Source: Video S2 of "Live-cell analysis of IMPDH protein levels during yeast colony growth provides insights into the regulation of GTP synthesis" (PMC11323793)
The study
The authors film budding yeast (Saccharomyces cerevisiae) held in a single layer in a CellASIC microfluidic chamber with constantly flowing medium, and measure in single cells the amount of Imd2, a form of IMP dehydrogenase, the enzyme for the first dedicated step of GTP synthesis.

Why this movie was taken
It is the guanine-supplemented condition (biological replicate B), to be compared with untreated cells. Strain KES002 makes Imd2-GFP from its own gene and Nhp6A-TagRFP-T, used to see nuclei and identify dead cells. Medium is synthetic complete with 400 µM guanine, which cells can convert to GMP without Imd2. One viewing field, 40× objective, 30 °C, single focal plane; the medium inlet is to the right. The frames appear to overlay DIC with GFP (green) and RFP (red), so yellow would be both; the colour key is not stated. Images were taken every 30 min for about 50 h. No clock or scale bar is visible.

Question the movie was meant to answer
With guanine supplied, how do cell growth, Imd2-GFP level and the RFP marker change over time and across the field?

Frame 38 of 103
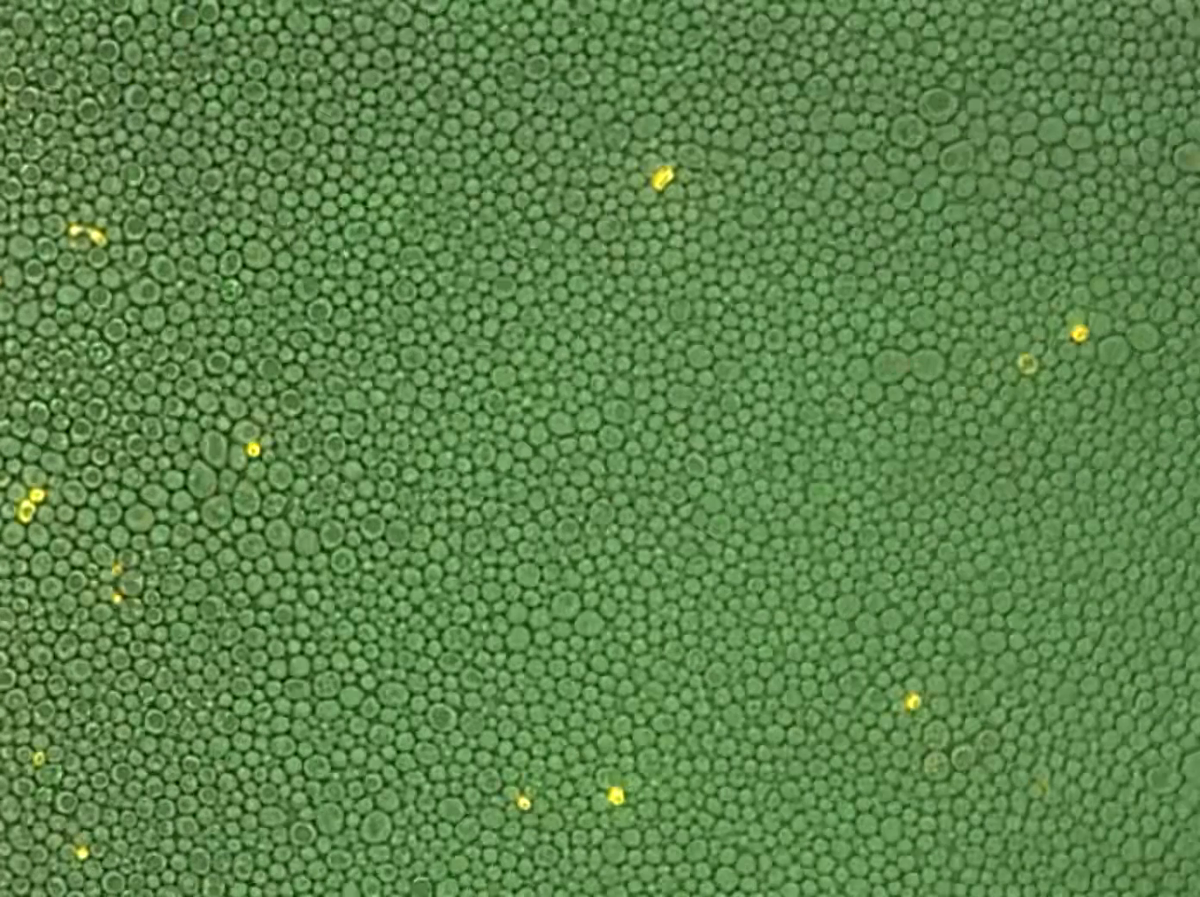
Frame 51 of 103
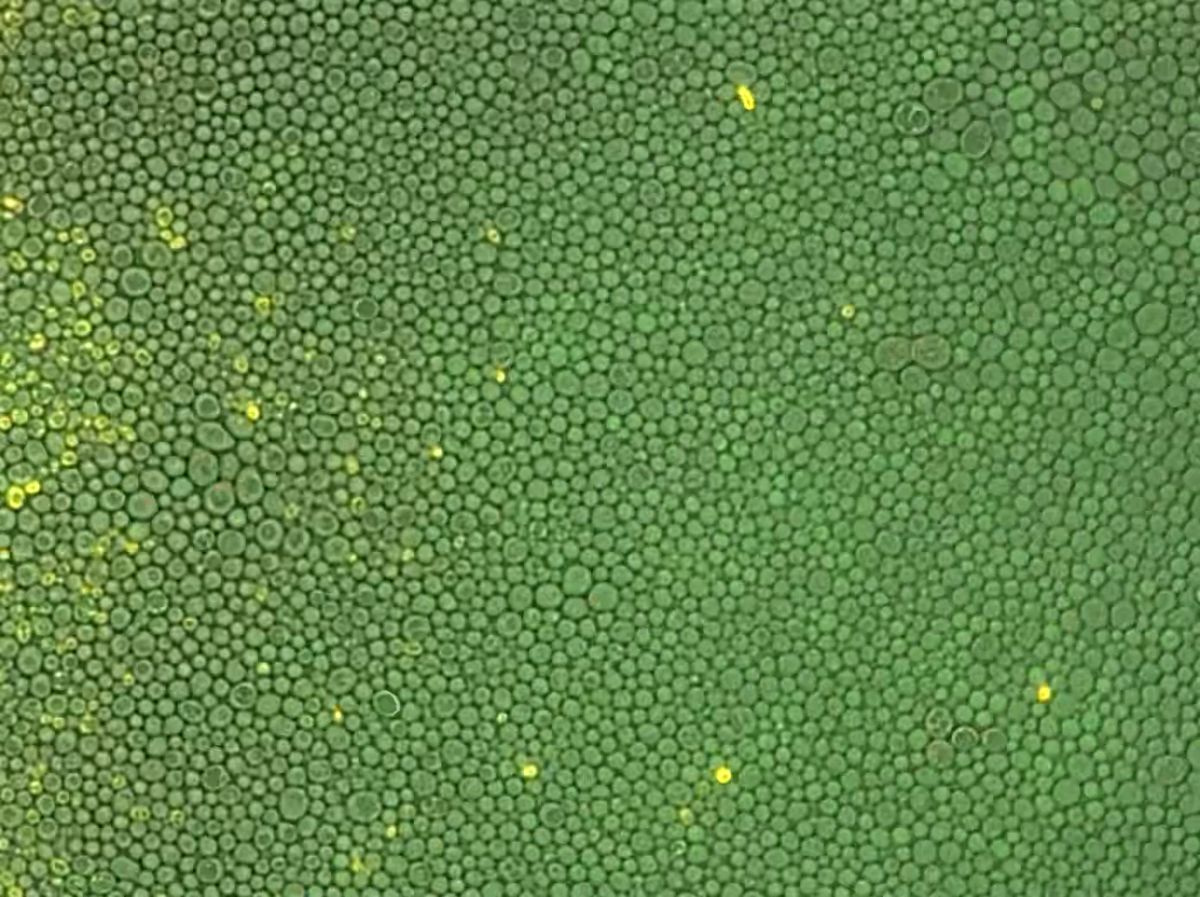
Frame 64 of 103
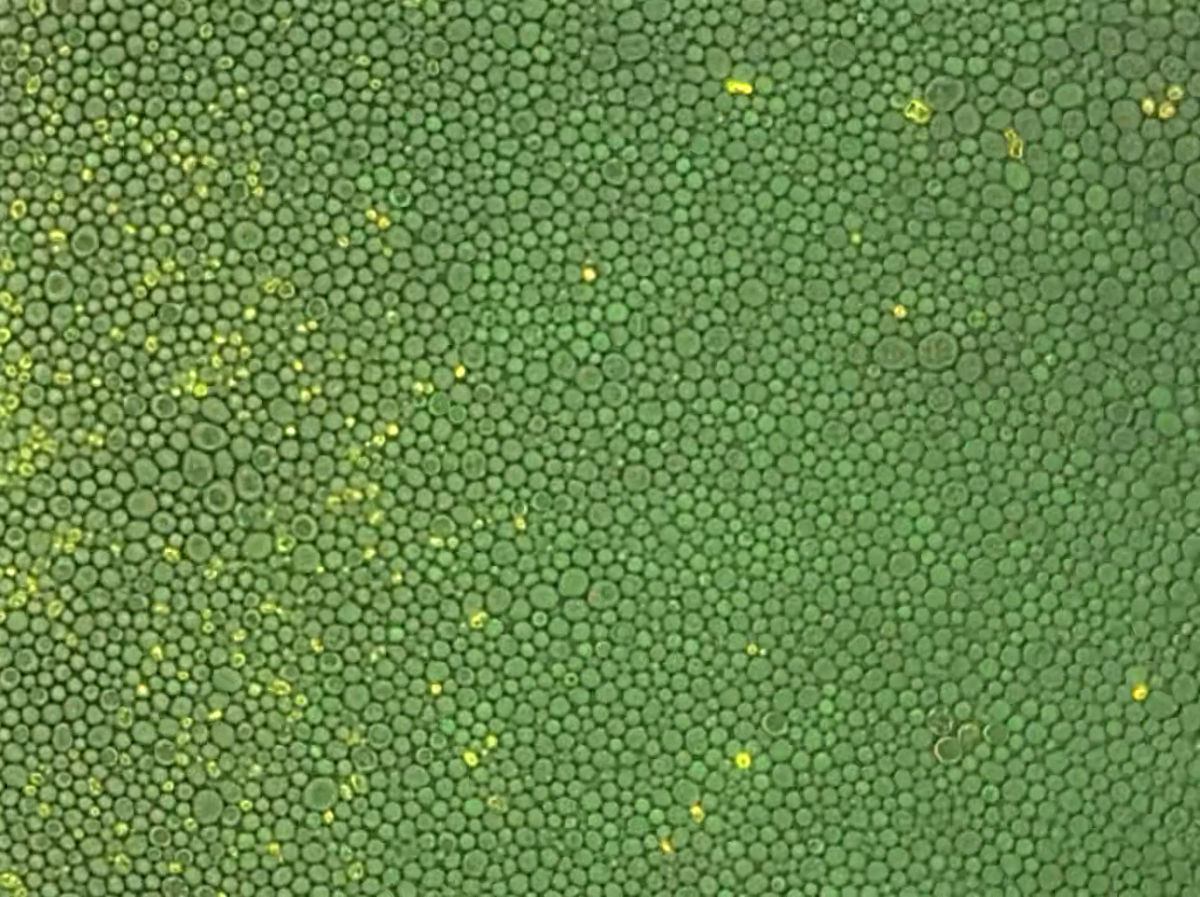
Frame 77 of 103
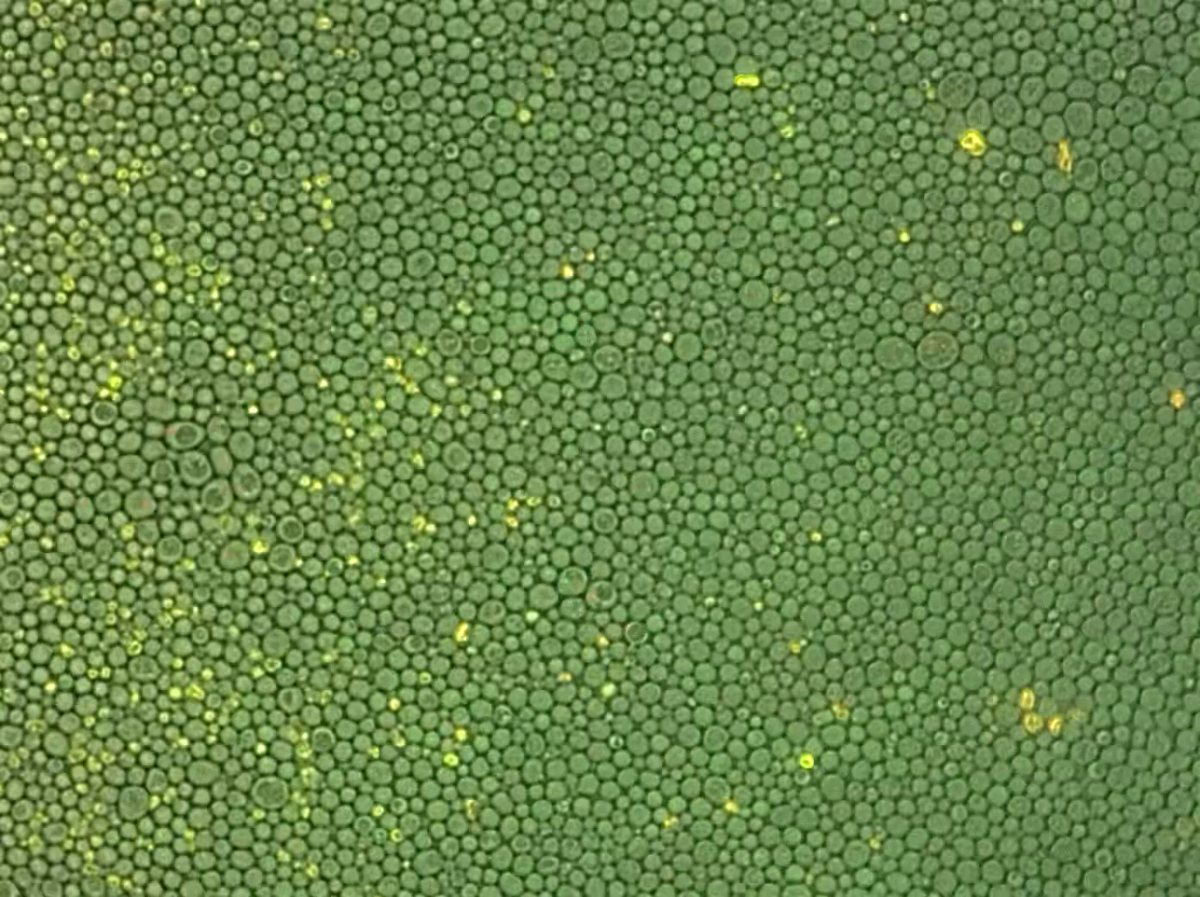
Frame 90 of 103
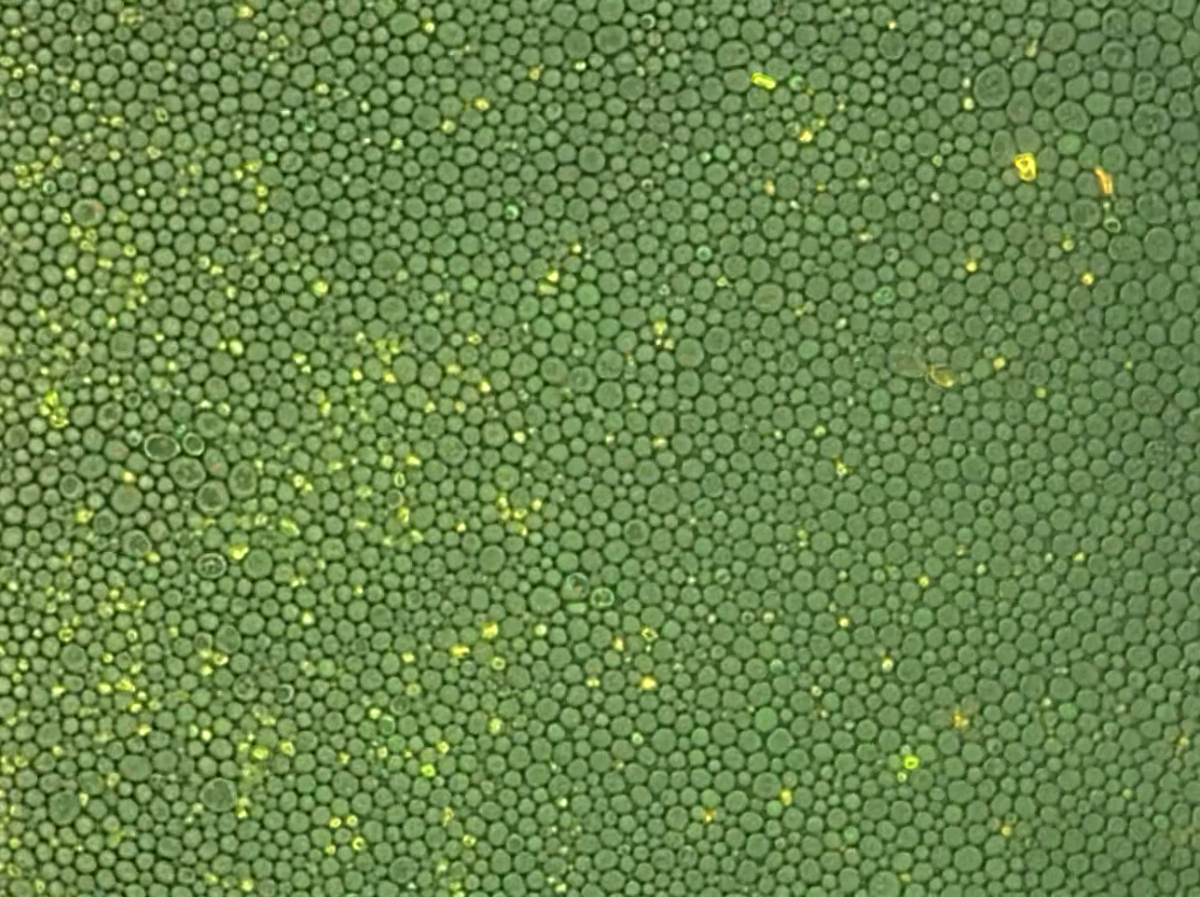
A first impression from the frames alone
Oversized founders form a near death-free island inside the zone of heavy death. Frames: from about frame 47 many small cells around this group shrink and brighten in both channels, yet the large cells and the patch next to them stay almost free of bright corpses until about frame 88. By then they have been in view for more than 30 h and were in place before crowding. Two collapse only at frames 91-94. Established: yeast survival in starvation depends on age, cell-cycle state and stored reserves. Inference: simple position along a nutrient gradient cannot explain survival here, because neighbours on both sides die first. Large vacuoles or reserves, early arrest before the crowd arrived, or a clone with different tolerance could protect them. The notes describe mixed fates but not this ordering by size and origin.

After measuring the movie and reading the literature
Death-sparse patch around giant yeast; size protection unproven
In one film, one small patch of yeast around a few unusually large cells had few dead cells for about 20 hours while most areas around it had more, but cell size did not predict death in three films, and a control film has a similar patch made of ordinary small cells.

The decisive tests could not be run: death times of founders against incomers need lineages traced through the crowding front, and no viability, vacuole or glycogen stain exists for this movie. The cause is therefore untested, and the finding is one patch in one movie.

The guanine-fed monolayer fills by about frame 26, and cells far from the inlet then begin to shrink and turn bright in both channels. The first reader noticed that a group of oversized cells in this zone, with its surroundings, stayed nearly free of such corpses.

The patch is there. The large cells appear to be a microcolony in place before the crowd engulfed it at frames 23-26. From frames 49 to 88 the corpse fraction within 70 pixels was 0-5%, against 5-15% at the same distance from the inlet, and three thresholds agree. The limits are real. There was no contrast at 43-48 and none after 88; the west became nearly as sparse; tracked small cells to the east and west also died little in some windows. One large cell had collapsed by frame 86, three more went at 92-94, and about four remained. Only five or six independent places lie at that distance, and relabelling gave p=0.008 at one frame but 0.10-0.35 at seven others.

The explanation by size is not supported. In tracked cells of this and two untreated movies, area did not predict death at matched position, with all three intervals spanning zero. Few small cells in the patch could be tracked, but they seemed spared as well. Some evidence leans the other way: very large cells died in 1 of 34 cases against 203 of 1602 (p=0.11), and corpses were slightly fewer than expected near large cells in 11 of 16 movie-frames. Modest protection of the very largest cells is not excluded.

The controls suggest a simpler reading. Corpses are clustered beyond distance from the inlet in 12 of 12 frames over three movies, though siblings or split corpses could contribute. Video S1 has a patch of ordinary small cells with 0 corpses where 7 were expected, and large cells just below lie among corpses. The patch here is also slow, but stillness does not predict survival elsewhere, and in S5 it goes with more death.

The paper reports left-sided death and suggests poor supply; its figure for this experiment plots population means only. The nearest published idea, early-adapted yeast surviving toxins that kill latecomers, is not tested here.

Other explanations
1. Size, vacuoles or reserves protect (about 15%). For: 1/34 vs 203/1602, and the slight corpse deficit near large cells in 11 of 16 movie-frames. Against: p=0.11; in S1+S5 alone 1 of 21 vs 132 of 1140, p=0.50; no area effect in 3 movies; the main part of the 34 may include the island's own large cells. Vacuoles and reserves were not measured.
2. Stagnation or early arrest (about 10%). For: the two island tiles are the most coherent in their columns, NCC 0.87 and 0.80, with low later corpse area (0.20, 0.40), and speed is under half. Against: across tiles coherence does not predict fewer corpses, rho +0.17 (p=0.10) main, -0.17 (p=0.09) S1, +0.38 (p=0.0001, wrong sign) S5; S1's empty patch was not stuck, NCC 0.50-0.56. Arrest itself was not measured.
3. Resistant clone (about 10%). For: the large cells appear to be one pre-crowding microcolony. Against: smaller cells that came in at 23-26 surround them and look spared too. Lineage untested.
4. Imaging artefact (about 3%). Against: no repeated frames in the difference check; three thresholds agree. Compression and merged segmentation limit precision.
5. Large cells already dead but dim (about 2%). Against: several change abruptly, outlining, collapsing and brightening at 92-94. No dye in this movie.

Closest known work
PMC11323793 (source, opened): same left-side death and nutrient idea; no patch or size test found.
PMC9639812 (nearest outside paper, opened): in glucose-depleted fission and budding yeast, autotoxins kill latecomers while early adapters survive. Same: early-versus-late survival in a starving clonal community. Differs: conditioned medium, no monolayer map. What is left as new here is only the description of one spared patch and of corpse clustering within x.
PMC6624017 (opened): growing and quiescent regions along yeast monolayers; passages read do not map death.
PMC12432192 (opened): review of death in structured yeast communities; layered colonies rather than local patches.
PMC1274246 (search opening only): guanylic nucleotide limitation and quiescence entry; not about death patches.

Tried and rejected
Size as cause: no area effect in 3 of 3 movies. Large-cell neighbourhoods in general: summed over four frames per movie, corpses 8 vs 12.3 expected in main, 4 vs 6.4 in S1, 8 vs 7.0 in S5, 12 vs 14.2 in S3 (sums of; the same corpses recur between frames), a slight deficit in three of four and not tested for significance. Stagnation as a rule: signs differ among movies. Founder areas: segmentation merged touching cells, discarded. Island term with size and position controlled: -1.8, -2.3, -1.3, -1.1; the interval excludes zero in three of four windows, but it rests on 15-25 tracked cells in one place chosen beforehand by eye. Tracking keeps about 456-596 live cells per window in the main movie and losses may depend on size.

